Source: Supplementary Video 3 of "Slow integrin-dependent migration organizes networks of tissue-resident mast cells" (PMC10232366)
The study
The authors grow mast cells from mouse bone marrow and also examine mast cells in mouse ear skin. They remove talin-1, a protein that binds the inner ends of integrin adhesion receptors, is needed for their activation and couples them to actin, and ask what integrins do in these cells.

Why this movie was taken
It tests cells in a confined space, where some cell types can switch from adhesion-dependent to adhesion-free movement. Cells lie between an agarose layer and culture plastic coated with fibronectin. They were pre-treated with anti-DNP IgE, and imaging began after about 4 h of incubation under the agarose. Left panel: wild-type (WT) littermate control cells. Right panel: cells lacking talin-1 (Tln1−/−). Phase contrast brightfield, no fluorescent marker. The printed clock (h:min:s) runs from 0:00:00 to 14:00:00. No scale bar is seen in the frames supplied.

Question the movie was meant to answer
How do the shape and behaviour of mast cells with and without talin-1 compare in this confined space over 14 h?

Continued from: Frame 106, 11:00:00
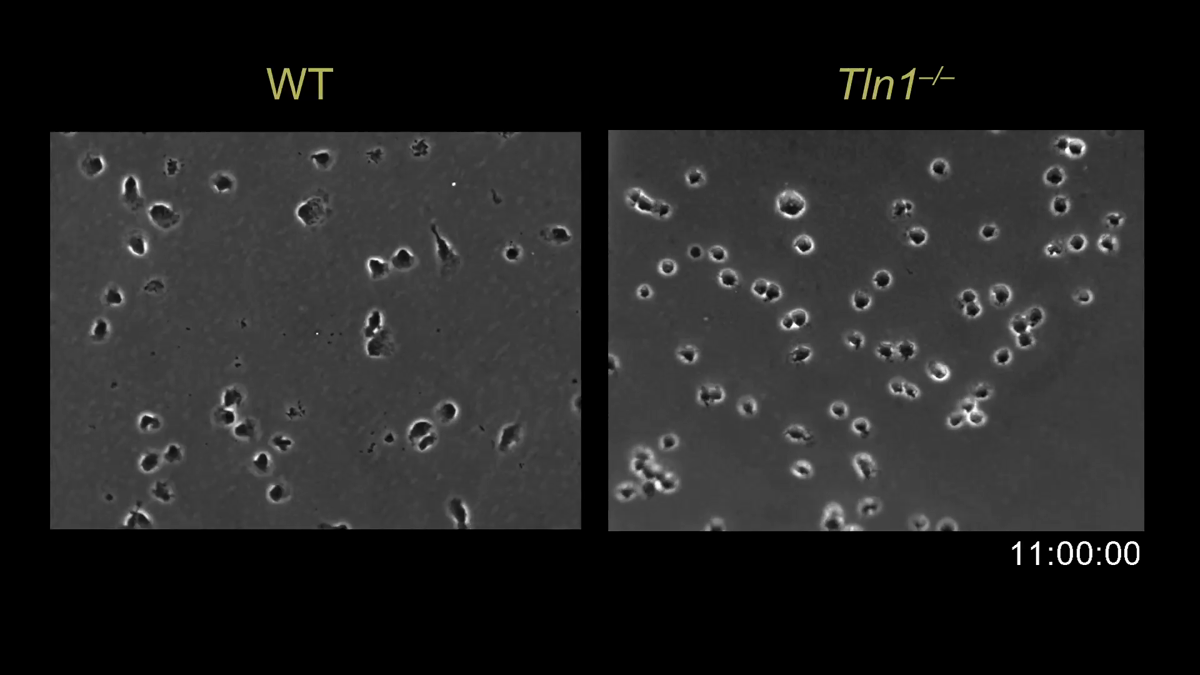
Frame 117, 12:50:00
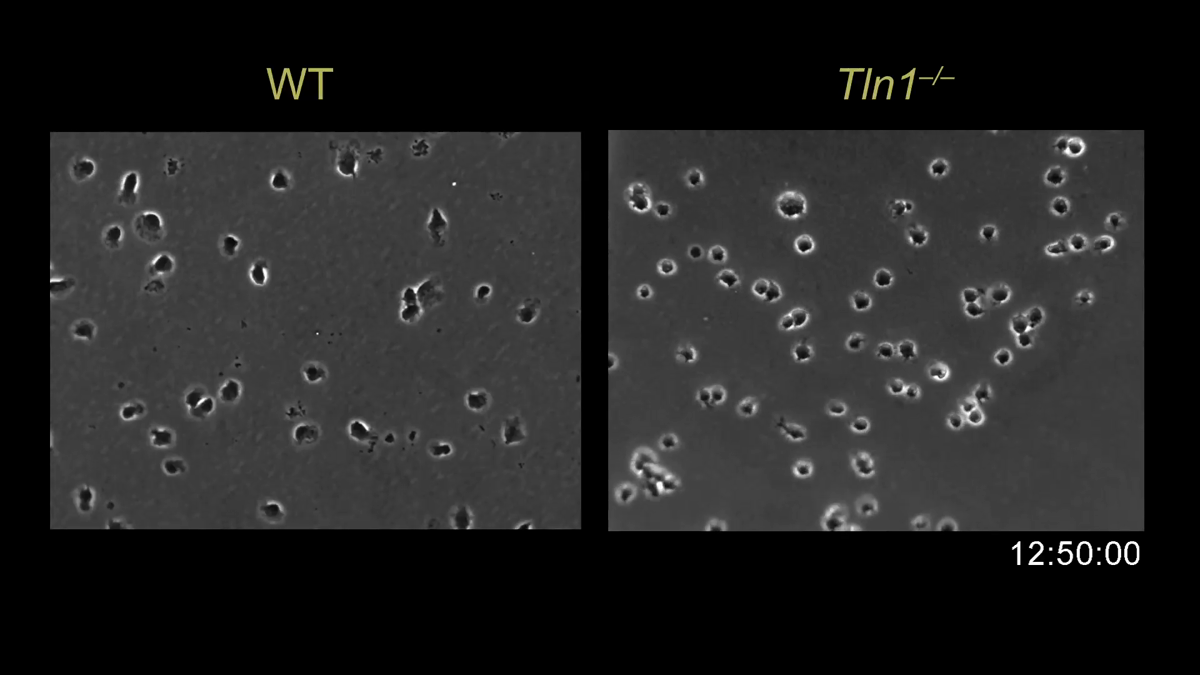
Wild-type cells again turn uneven grip into slow travel. The upper-right spindle, which had kept its place for hours, keeps a spread foot at its upper end in most frames up to 12:40, while from about 12:10 its lower end draws in. By 12:50 it is a short diamond, its body about one cell width nearer the place of that foot. Its lower anchors probably gave way, so this stall was also reversible. The former lower spindle creeps a further two to three round-cell widths, keeping a broad lamella while compact cells join and leave it; two lie against it at 12:50. The large spread cell near the top swings its lamella around its body, stretches beside a stationary ragged cell by 12:30 and gathers there, gaining only a few cell widths.

Talin-1-deficient cells keep their places. The elongated upper-left group gathers into a compact body beside one separate cell, and an upper-right cell repeatedly lengthens and shortens, shifting less than a body width. Contractility thus persists late in the movie, still without useful traction.

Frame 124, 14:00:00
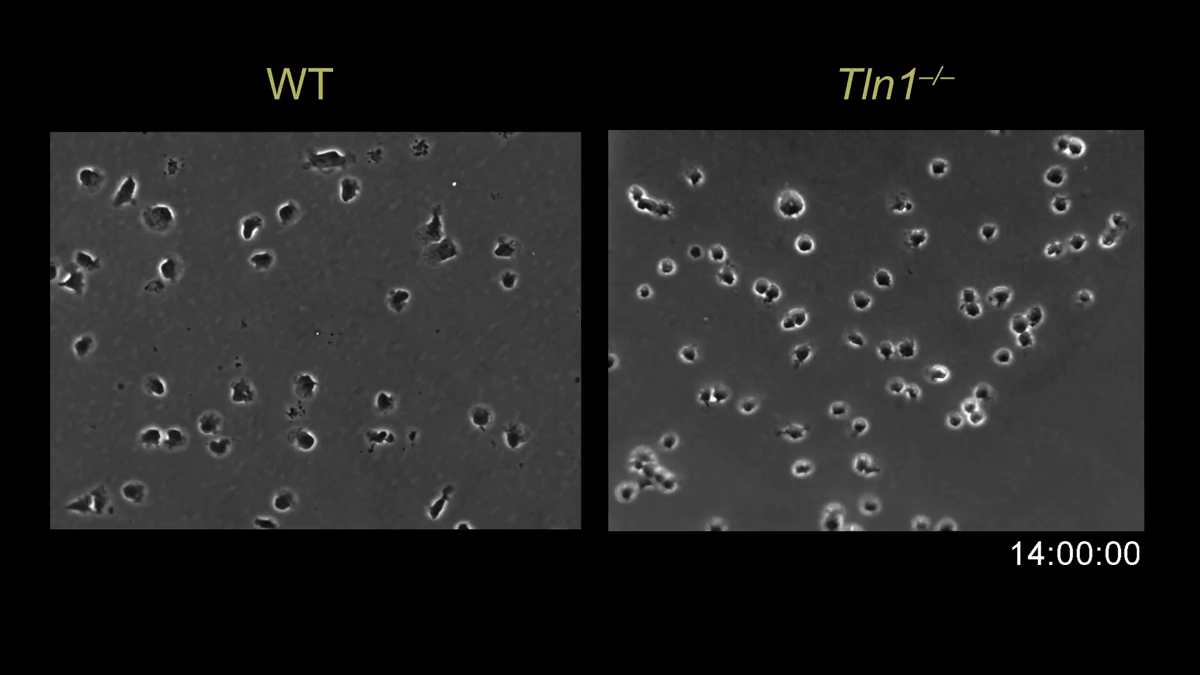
Wild-type cells remain adhesive and motile to the end. The former lower spindle sheds its two compact companions and, mostly by 13:30, creeps about two round-cell widths further up, until its lamella meets the upper-right cell. That cell had shortened, but stretches again by 13:30, so its anchors are rebuilt and its release was only temporary. The large cell near the top gathers, re-spreads and stretches with little net gain, while compact cells split and re-pair throughout.

Talin-1-deficient cells still occupy nearly their original places. The compact upper-left body draws out again beside its neighbour by 13:10, and an upper-right cell lengthens to touch another by 14:00, shifting less than a body width. Such activity argues against general death or paralysis.

Over 14 h, confinement has not given these mast cells an adhesion-free mode of travel. Talin-1 is needed for their spreading and crawling here, probably by transmitting actomyosin force through integrins; without it, contraction reshapes cells but rarely displaces them.

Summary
Wild-type mast cells crawl by building and releasing adhesions to the floor, probably fibronectin anchors held by talin-linked integrins and loaded by actomyosin. They are mixed round and stretched at 0:00, moving by 0:10, and widely rearranged by 1:50. Grip does not guarantee travel. Broad, spread cells often re-site their lamella around the body for little net gain, whereas a compact cell moved three to four cell widths by 3:30. Cells stretched between two ends can stall: one spindle held its place and axis from about 5:00, shortened by 8:10, and then crept upward through 14:00. Contacts mostly form and break, and round cells can return to a spread state; very bright, rounded wild-type cells become rare late on, consistent with progressive flattening. One cell rounded up at 4:20 and most likely divided by 5:10, its daughters parting within ten minutes.

Talin-1-deficient cells remain mostly round and in place throughout. Some extend, bend and withdraw processes or lengthen and shorten (for example 0:20, 3:30–4:00 and 11:00–14:00), so their cortex stays active and contractile. Their bodies usually shift less than a cell width, consistent with lost traction, though force and integrins were not imaged.

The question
The movie answers the question clearly for these fields. Wild-type cells change shape, spread and relocate, whereas talin-1-deficient cells stay largely rounded and keep nearly the same map of positions and clumps. The area covered by talin-1-deficient cells at 0:00 and at 14:00 overlaps by about 75% of their combined area, against 8% for wild type, close to chance; after ten minutes the average figures are 85% and 44%. Comparing 0:00, 1:50, 4:30, 7:30 and 14:00 shows this best; the ten-minute steps from 0:00 to 0:20 show that wild-type movement starts at once. Confinement therefore did not reveal effective adhesion-free migration over 14 h. In the same paper's 10 µm channel movie, wild-type cells travel while those lacking talin-1 mostly stay put, so narrower confinement did not rescue them either. The mechanism is answered only partly: failed traction is inferred here, and one field per genotype gives no replicates or rescue. The caption of a companion actin movie reports faster retrograde flow without talin-1 under agarose, as expected of a slipping clutch. A chemoattractant might still reveal another mode, and an activating IgE clone could have raised wild-type adhesion.

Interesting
First, a piece much smaller than a wild-type cell appears at 0:10 near a retracted cell end, reshapes, travels about its own length by 2:50, and repeatedly extends and gathers until about 9:00 while nearby specks stay fixed. It then remains an unchanging speck to 14:00. A second piece near the upper right also reshapes for hours before turning granular by 12:00. They are probably shed fragments whose actin works until they run down. Confidence is high for activity, moderate for origin. Image membrane and actin labels, then inhibit actin.

Second, wild-type spindles stall for hours, then release gradually (about 5:00–11:00) or temporarily (12:10–13:30). Balanced anchors may trap strongly adhesive cells, giving an optimal grip for speed. Confidence is high for stalling, moderate for the cause. Vary fibronectin density, image adhesions with traction-force microscopy, or cut one end by laser.

Third, talin-1-deficient cells extend, re-aim and withdraw processes without travelling, and clumps persist, whereas the probable wild-type daughters crawl apart at once. Protrusion may be separable from traction, and clumps may last because cells cannot crawl apart. Confidence is high for shape change, low for the clump explanation. Image actin and DNA, inhibit myosin, measure cell–cell separation force, and re-express talin-1 or an integrin-binding mutant.

